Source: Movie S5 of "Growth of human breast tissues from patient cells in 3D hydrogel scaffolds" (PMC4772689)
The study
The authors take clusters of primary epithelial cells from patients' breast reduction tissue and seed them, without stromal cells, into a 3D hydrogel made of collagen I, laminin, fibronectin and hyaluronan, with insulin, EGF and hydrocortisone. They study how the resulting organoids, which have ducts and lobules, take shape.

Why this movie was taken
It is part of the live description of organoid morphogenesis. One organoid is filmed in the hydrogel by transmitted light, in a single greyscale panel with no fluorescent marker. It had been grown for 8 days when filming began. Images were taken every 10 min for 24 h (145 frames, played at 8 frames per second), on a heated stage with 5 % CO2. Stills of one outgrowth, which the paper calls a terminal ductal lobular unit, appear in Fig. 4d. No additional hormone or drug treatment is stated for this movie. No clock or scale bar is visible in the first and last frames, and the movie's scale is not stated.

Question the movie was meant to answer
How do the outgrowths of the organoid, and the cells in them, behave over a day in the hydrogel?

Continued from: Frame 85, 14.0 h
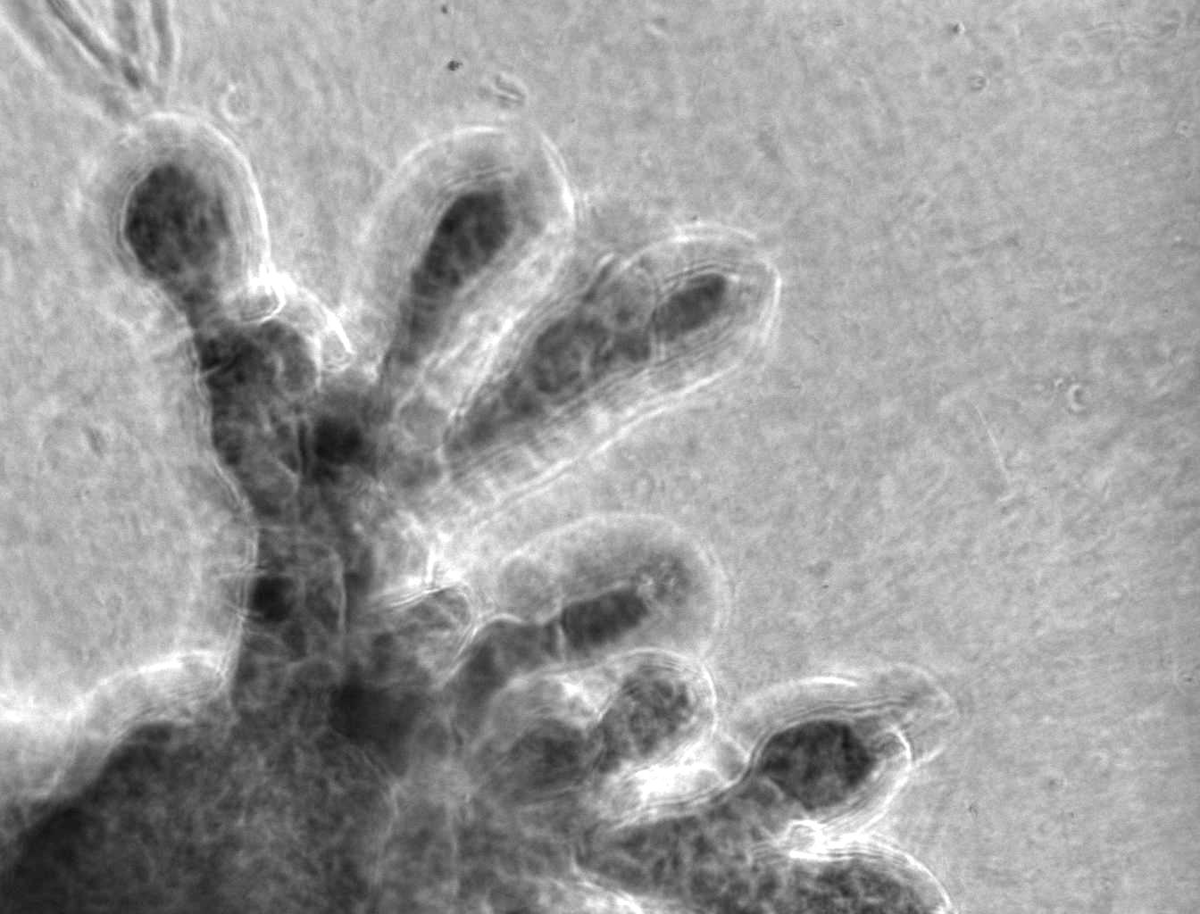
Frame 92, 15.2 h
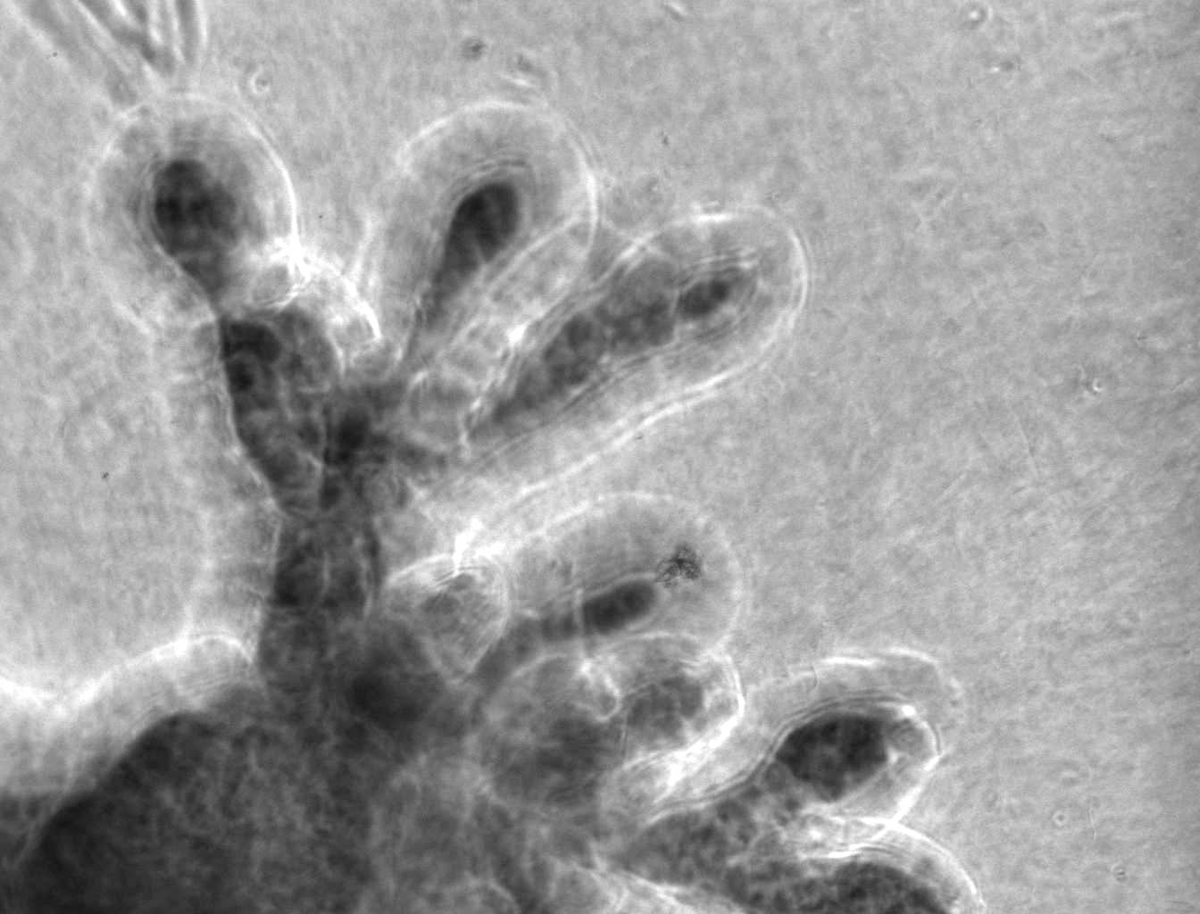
The epithelium keeps its overall architecture, but the finest detail of the movie so far has been lost and little can be said about its cells. From 14 to 15.2 h every branch, near and far, gains a broader halo and a smaller dark core. Thinning of the branches, smoothing of the forked neighbour's shoulder and spreading of the dark core on the trunk's flank all fit this common blur, so none of them shows cells re-cohering or merging with the duct.

Beside the lower trunk, the mound above the dark body gains a rounded outline, either cells compacting into a bud or a bud coming into focus at another depth; the second is more likely, because a high or low bud would sharpen as the midplane blurs. The far lower branch's pale outline still projects ahead of its rounded body and neither advances nor retracts measurably.

A granular patch in the outgrowth below turns from pale to dark, probably vesicles or debris whose contrast reversed with focus; it is not evidence of death or division.

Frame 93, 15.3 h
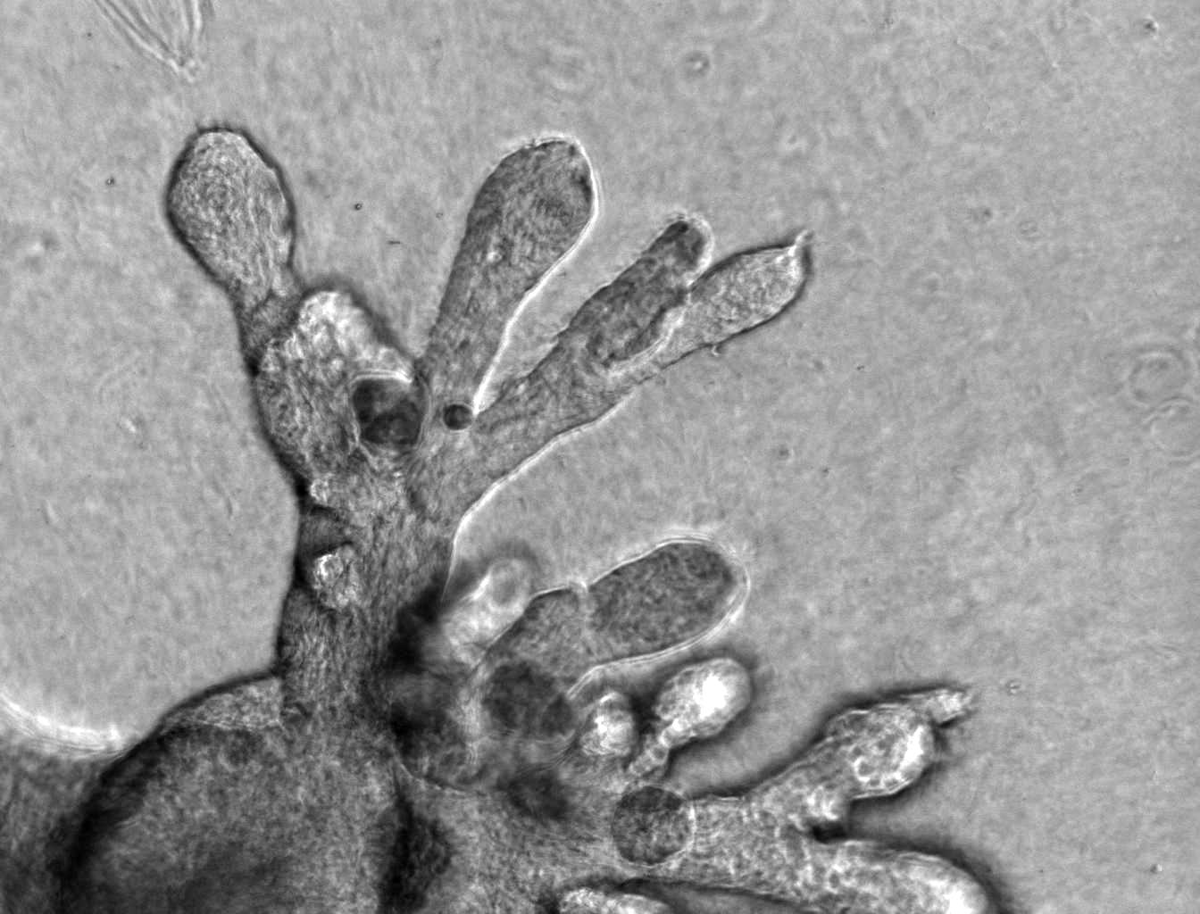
The epithelium has probably changed little in these 10 minutes. Every branch and the gel specks change appearance together, which is a refocus, and the sharper view shows what the tissue did through the blurred hours.

The leftmost end has become a broad bulb on a narrow neck, more than half as wide again as the finger it was at 0 h, with concentric arcs in its texture; arranged around its centre, they fit cells circulating within it. The middle branch is a little over a tenth longer from the branch point than at 0 h. Beyond it, the forked pair has two ends separated by a cleft, and the outer one carries a small pointed tip, probably a leading cell. The far lower branch ends in a ragged prong, probably cells gripping collagen, with a tiny separate body in the gel a short way ahead. A bright knob and notches remain on the trunk's flank.

The dark body persists at the branch point, with the small dark sphere that has sat beside it in the crotch since the start, perhaps a shed or dying cell. Fine lengthwise texture in the trunk and branches fits cells elongated along the duct, possibly basal cells, though no marker confirms that.

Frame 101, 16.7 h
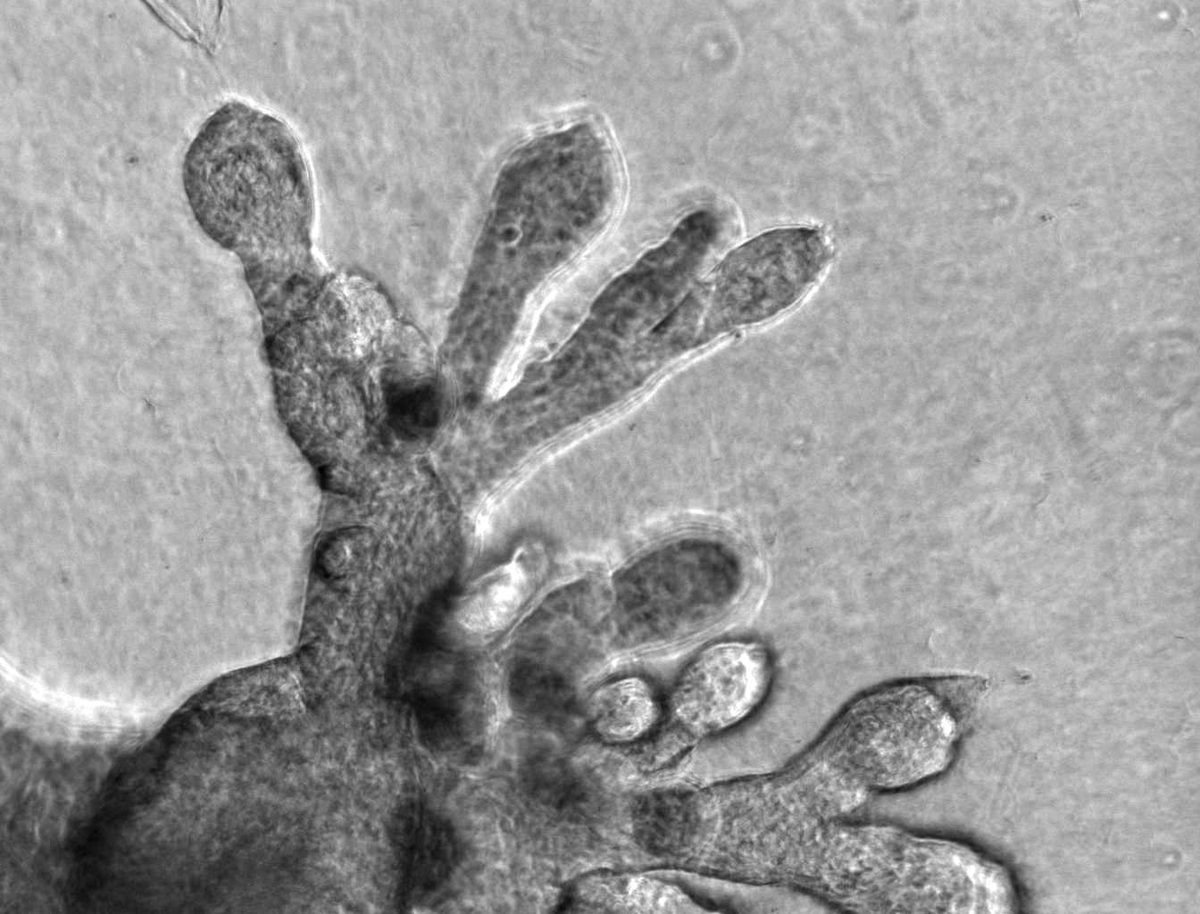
Cells circulate inside the leftmost bulb while its outline stays put. Within 40 min its fine texture is almost completely replaced, whereas the trunk, fork and middle branch keep much more of theirs in the same frames. Streaks cross the bulb in opposing directions, as would be seen if its near and far faces move opposite ways. In a companion clip of this same organoid (Movie S2) the authors mark this bulb as a rotating lobule; from one plane I can show the turnover but not a full turn. Persistent rotation of rounded ends is known in other human breast organoids (PMC10903482). A small dark inclusion in the bulb's flank, visible by 16.0 h, keeps its place and so does not join the movement. The bulb's flat top also begins to rise to a low apex.

On the outer arm of the fork, the small point shrinks by about 15.8 h and gives way to a blunter end by 16.0 h, consistent with cells withdrawing a probe. The middle branch's dome gains a corner by about 16.0 h that persists, perhaps where cells pull on the collagen. The far lower branch keeps a fine, pale spike ahead of its body.

The middle branch's ring returns to view nearer the tip than at 9 h. If it is the same vacuole or tiny lumen, cells moved outward along the branch in between. Focus is shifting, so the fading sphere in the crotch is not evidence of clearance.

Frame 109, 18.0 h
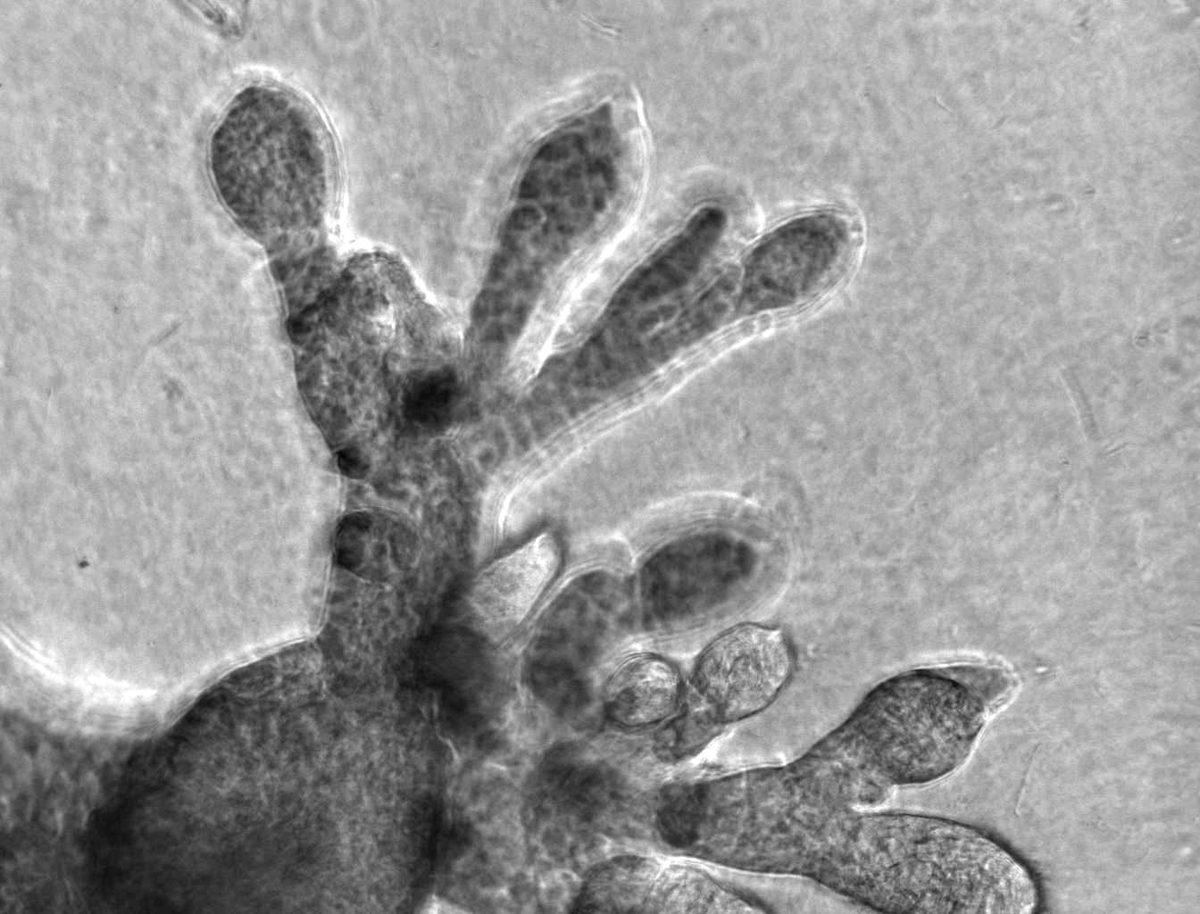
The leftmost bulb's cells are at their most mobile of the movie so far: over 40 min no fixed pattern survives inside it, while the trunk, fork and middle branch retain theirs, and a weak drift of texture runs across the bulb toward the middle branch. This fits the rotation the authors mark there, with cells sliding around a common axis inside a cohesive end. The dark inclusion in the flank stays where it was until blur hides it, and the bulb keeps a low apex.

The middle branch's corner narrows into a small point by about 17.3 h and persists to 18 h, probably because one or a few cells are pulling on collagen there.

The far lower branch's spike appears by about 17.2 h as a wedge, then as a pale, blunt cap ahead of the rounded body. All edges soften over the same frames, so this is probably mostly defocus and not spreading of the leaders. The fork's outer end also looks rounder, for which blur is an equally good explanation. The small lower outgrowth regains a corner.

Cobbled, cell-sized outlines now show in the branches and trunk, perhaps packed cells at a different depth from the lengthwise texture seen earlier. The middle branch's ring widens and fades in place, probably defocus.

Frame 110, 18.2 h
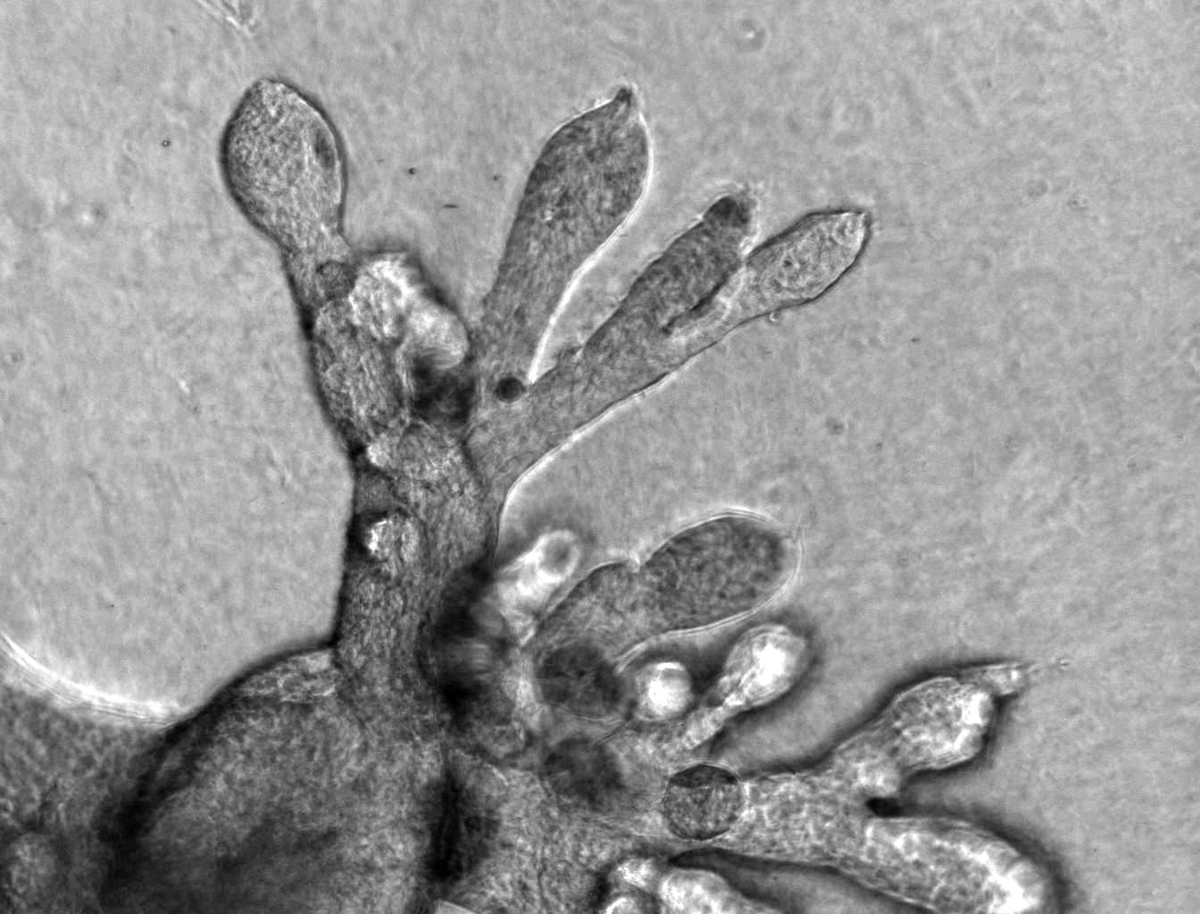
The epithelium has probably changed little in these 10 minutes. Branches at all depths and the gel change contrast together as the tissue shifts, so this is a refocus. Its value is in showing what happened while the view blurred.

The middle branch now ends in a distinct point and is nearly a tenth longer from the branch point than in the last comparably sharp view at 15.3 h, so cells there have gained ground into the gel while pulling to a tip. The leftmost bulb has also extended, by slightly less, and its flat top has become an angular apex. Its dark flank inclusion is still in place.

The far lower branch sends out a narrow finger ahead of a bulbous body of followers, with a finer thread that points at the tiny body in the gel beyond. One or a few leading cells probably grip collagen there. The fork's outer arm keeps an angular tip.

The dark sphere is still in the crotch beside the branch point; a shed or dying cell remains possible. Lengthwise texture returns in the trunk, supporting the idea that it lies at a different depth from the cobbled outlines. At the far lower branch's base, a dark patch resolves into a round profile with a dense cap, perhaps a bud seen end-on or a small cyst.

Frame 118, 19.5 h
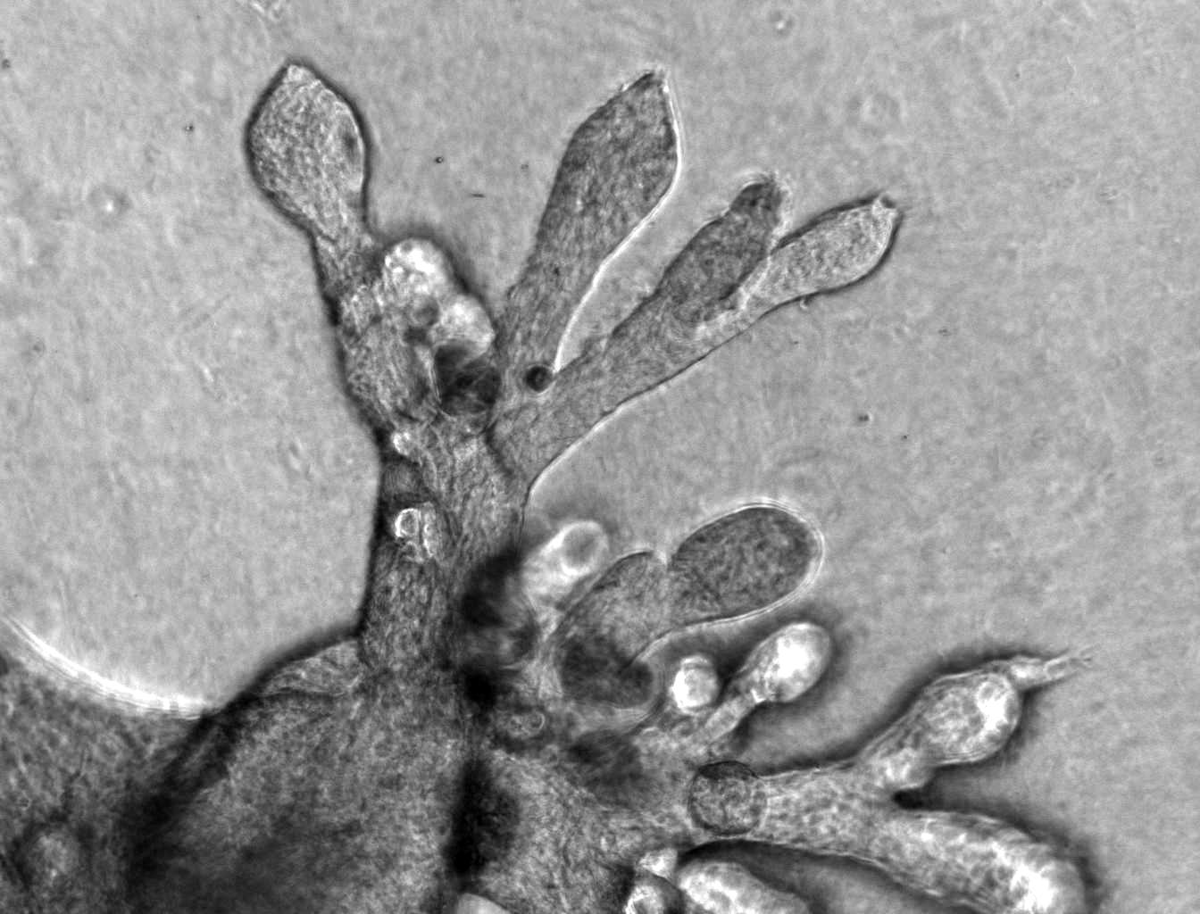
The far lower branch's leaders are gaining ground. Its finger lengthens beyond the neck and bulb and closes more than half of the gap that separated it at 15.3 h from a tiny body in the gel. The fine thread seen ahead of it bridges toward that body, whose position is nearly fixed, so the thread's still end is not a measure of the leaders' progress. The authors mark this tip as a leader cell in a companion clip of the same organoid. Leading cells probably pull on collagen while followers stay packed behind.

The middle branch's point persists and its dome tapers into it. The leftmost bulb's apex, already present at 18.2 h, persists too; the sharper change at 19.3 h is partly a refocus. Cells behind these points are probably lining up with a pull on the collagen, and both tips gain only a little.

Inside the leftmost bulb, fine texture is still replaced within 40 min while other branches keep theirs, so its cells go on circulating although the end is pointed. Its dark flank inclusion stays put.

The sphere in the crotch stays fixed beside the branch point, which makes a migrating cell unlikely. The dark body there resolves into a rounder form and the trunk knob into paired rings, but focus alone could reveal these.

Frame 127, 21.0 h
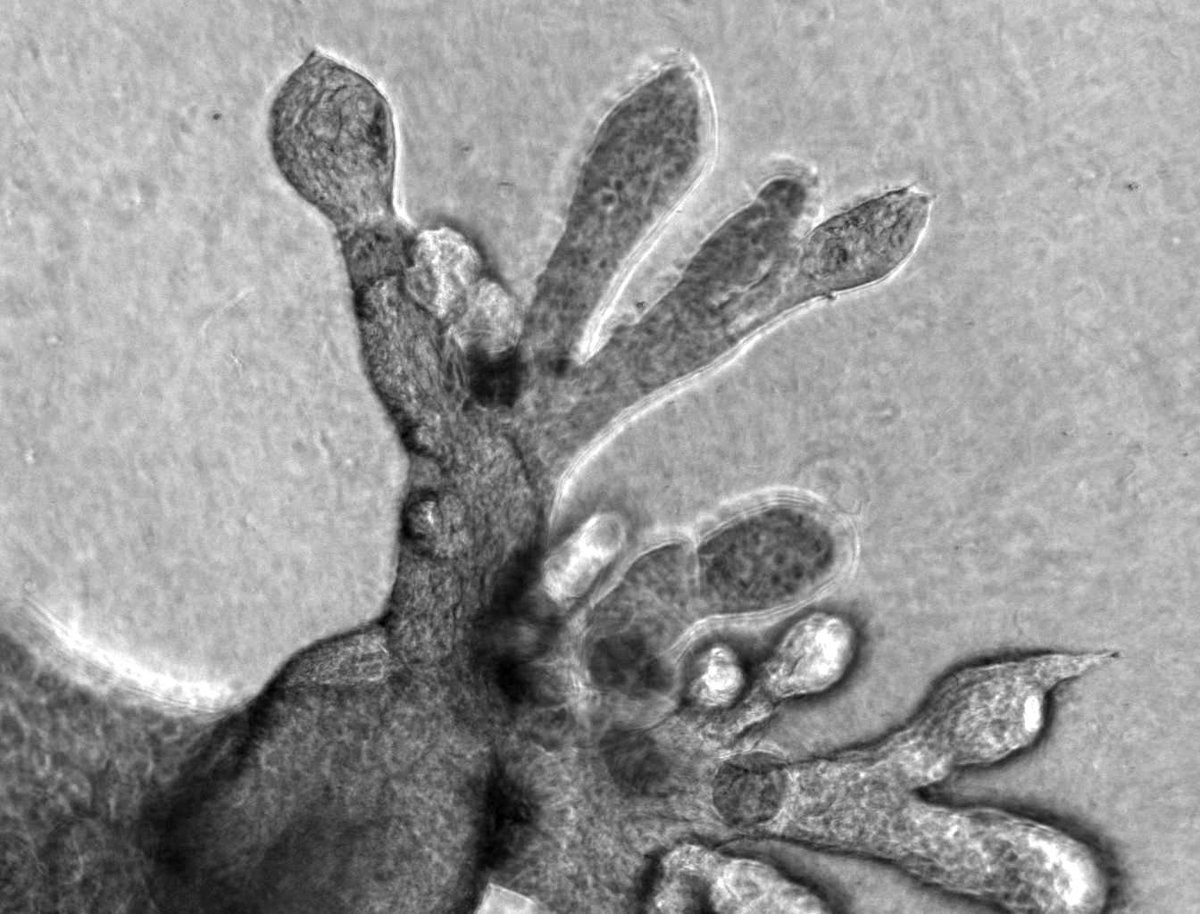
The far lower branch's leaders reach the tiny body in the gel ahead of them: the finger closes the remaining gap, and by about 20.8 h its tip meets that body as one continuous beak. From about 20.3 h the finger also widens at its base and the bulb tapers into it. Followers are probably moving or being drawn into the space behind the leaders, although focus is changing slowly and may exaggerate how smooth the taper looks. Whether the cells grip the body itself or the collagen beside it cannot be told.

In the leftmost branch, the bulb becomes slightly rounder, leaving its apex as a small offset nipple, so junctional rounding and a local pull on collagen may act together. Inside the bulb the fine texture is still replaced faster than elsewhere, so cells continue to change places, though less completely than at 18 h. The flank inclusion remains where it was. The fork's outer arm stays angular. The middle branch looks blunter, which may be partly optical.

The ring returns in the middle branch, farther out than its 9 h position, consistent with a persistent vacuole or tiny lumen carried toward the tip. The trunk knob's paired rings give way to a single rounded profile, and the crotch sphere fades, but focus is shifting, so neither merging nor clearance is established.

